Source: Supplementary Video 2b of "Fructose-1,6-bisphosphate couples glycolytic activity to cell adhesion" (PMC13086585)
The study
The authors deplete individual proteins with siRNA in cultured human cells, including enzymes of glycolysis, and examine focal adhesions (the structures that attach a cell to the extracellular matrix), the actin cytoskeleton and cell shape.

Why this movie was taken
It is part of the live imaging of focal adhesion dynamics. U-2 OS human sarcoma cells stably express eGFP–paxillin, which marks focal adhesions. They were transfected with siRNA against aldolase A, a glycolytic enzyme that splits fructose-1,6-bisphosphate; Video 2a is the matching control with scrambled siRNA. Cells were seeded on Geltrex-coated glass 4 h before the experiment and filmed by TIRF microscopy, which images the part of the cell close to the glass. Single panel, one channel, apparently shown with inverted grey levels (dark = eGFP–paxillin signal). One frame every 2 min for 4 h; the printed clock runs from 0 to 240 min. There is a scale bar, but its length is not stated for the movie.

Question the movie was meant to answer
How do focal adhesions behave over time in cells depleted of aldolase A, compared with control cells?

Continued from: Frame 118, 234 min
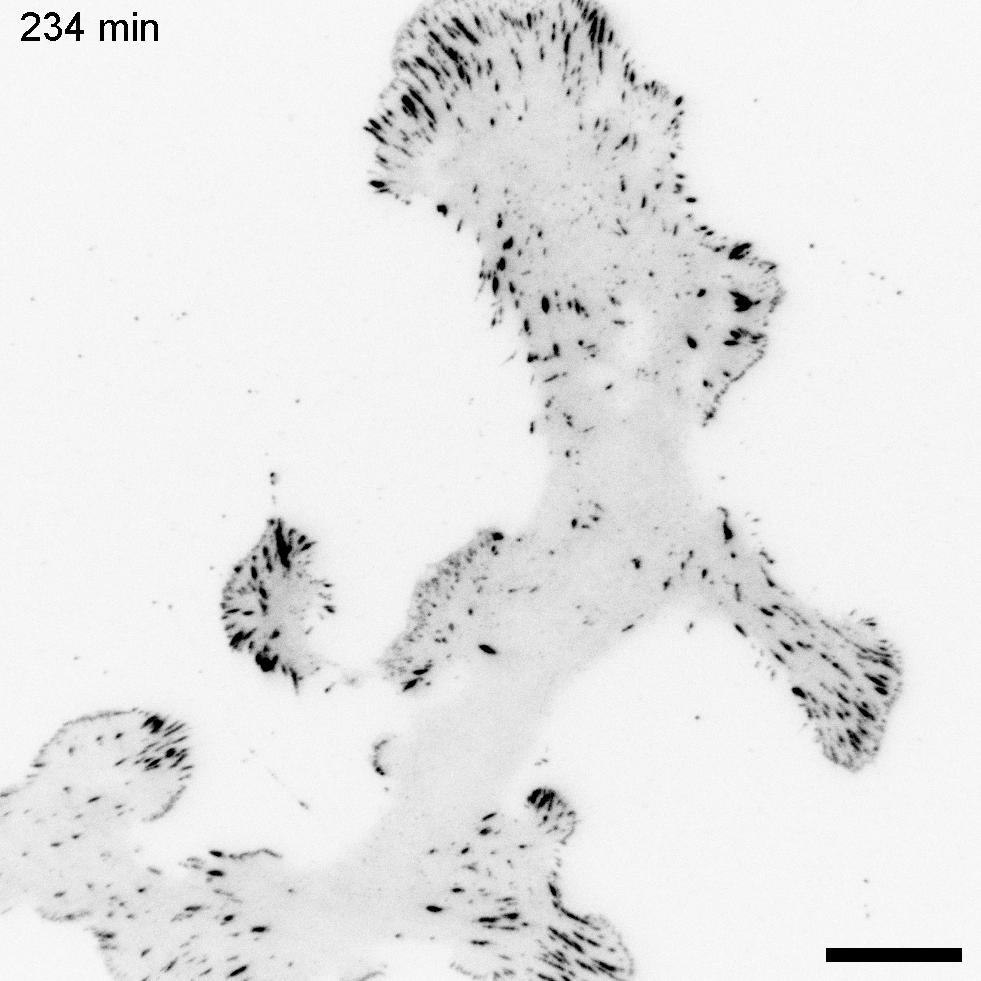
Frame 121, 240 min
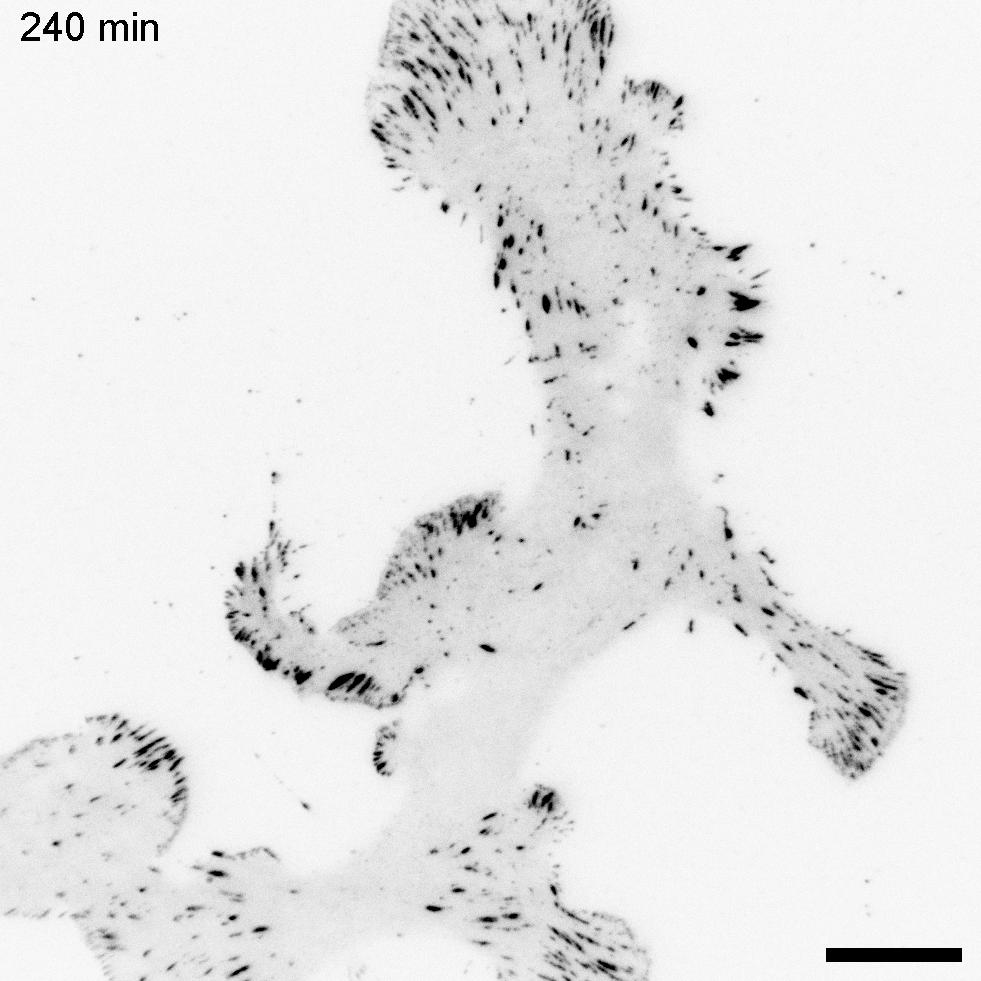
The cell rejoins its convex-side sheet. By 236 min the waist lamellipodium has bridged the gap along the beaded strand. Such speed suggests that a surviving link refilled or settled back into the TIRF layer; true separation and membrane fusion is unlikely. Coarse, oblique adhesions line the bridge's outer margin by 238–240 min, while the sheet's inner edge retracts and its long fibre-side plaque breaks up, probably as actomyosin load shifts to the new connection.

The waist sheet's fine dots elongate into radial adhesions within about 6 min, and the small bud's row strengthens. The lower lobe's rim also gains radial adhesions, while the outer flank loses its lamellipodium and falls back onto coarse plaques.

To the end, this aldolase A siRNA-treated cell assembles, matures and dissolves adhesions, though some release late. Its longest adhesions stay short throughout: the 90th percentile of length is about 0.2 of the scale bar at early and late times alike. Whether this, the turnover rates or the lobed shape reflect aldolase loss cannot be settled from one cell.

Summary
Integrin-based adhesions couple the matrix to actin. Lamellipodia laid down fine eGFP–paxillin dots, and a subset elongated within about 10 min as protrusion slowed, probably under actomyosin load. Adhesions then dissolved or persisted as plaques that were overrun or stranded.

At 0 min the cell was broad, with a long convex adhesive margin. From 30 to 62 min the former rear became a front while the convex side retracted. Two separate anchors then released. The coarse corner anchor beside the concave margin weakened by 48 min, thinned to a beaded strand by 62 and lost its link by 82–84. A side point that formed by about 62 min released between 92 and 112. A new fan and the former-rear tip fused into another upper front by 144–146 min, and the upper lobe, stretched on a thinning neck, withdrew from view by about 150–154. After 172 min several lobes protruded and contracted out of step. The convex-side sheet had no visible link at 224–230 min but was broadly reconnected by 236–240. The cell ended branched, so local cycles of protrusion and holding never settled into one stable front.

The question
This movie answers the question partly. In this aldolase A siRNA-treated cell, adhesions still assemble, mature and disassemble. Fine dots elongate at 38–42, 200–214 and 234–240 min; both anchors disappear, by 84 and 112 min; even long-lived basal plaques fragment after 182 min. Turnover is uneven: some plaques outlast the cytoplasm around them (62–76, 172 min), while others vanish within minutes.

Measured the same way, this cell's longest adhesions are shorter than in the control of Video 2a and in a second control, Video 1a (90th percentile of length about 0.20 of the scale bar, against 0.27 and 0.32). Turnover does not clearly differ: 54% of adhesions persisted over 20 min, against 42% and 54% in the controls, whereas 80% did in the phosphofructokinase-depleted cell of Video 1b. With one cell per movie and unknown knockdown, the shorter adhesions are a lead, not a proven effect. The frames at 0, 112 and 240 min show the change to a lobed, branched shape, but the 2a control also forms competing lobes and long tails, so lobes alone do not mark aldolase loss.

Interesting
1. Protrusion restarts from old anchors: the new front began where a fibre met the margin and overran a stranded adhesion, which became a long one (30–38 min); the cell later overran an abandoned strand (102–106 min), climbed a retraction fibre (160–192 min) and regrew a sheet on the convex-side strand (from 182 min). Filopodial adhesions also elongate when a lamellipodium overruns them (PMC4167701). Leftover contacts may guide regrowth. I am fairly sure of the sequence, less of the cause. Cutting fibres by laser, or imaging integrin and Rac activity, would test it.

2. Adhesions stay short although they persist about as long as in controls, so growth may be limited more than lifetime. One cause could be weaker actomyosin pull; another could be actin itself, since aldolase A binds the actin cytoskeleton in breast cells (PMC4073055). Both are guesses. Measure many cells, with siRNA-resistant aldolase A rescue, including a catalytically dead form, while imaging myosin, RhoA and ATP sensors.

3. Cytoplasm often withdraws before paxillin leaves, and necks thin while lobes stay attached. Rear release may lag behind contraction, but the control's tail likewise lingers as a thin strand for about 40 min, so this lag need not come from aldolase loss. Measure rear-release times in many cells, add traction microscopy, and use a membrane marker with confocal imaging to see links above the TIRF layer.

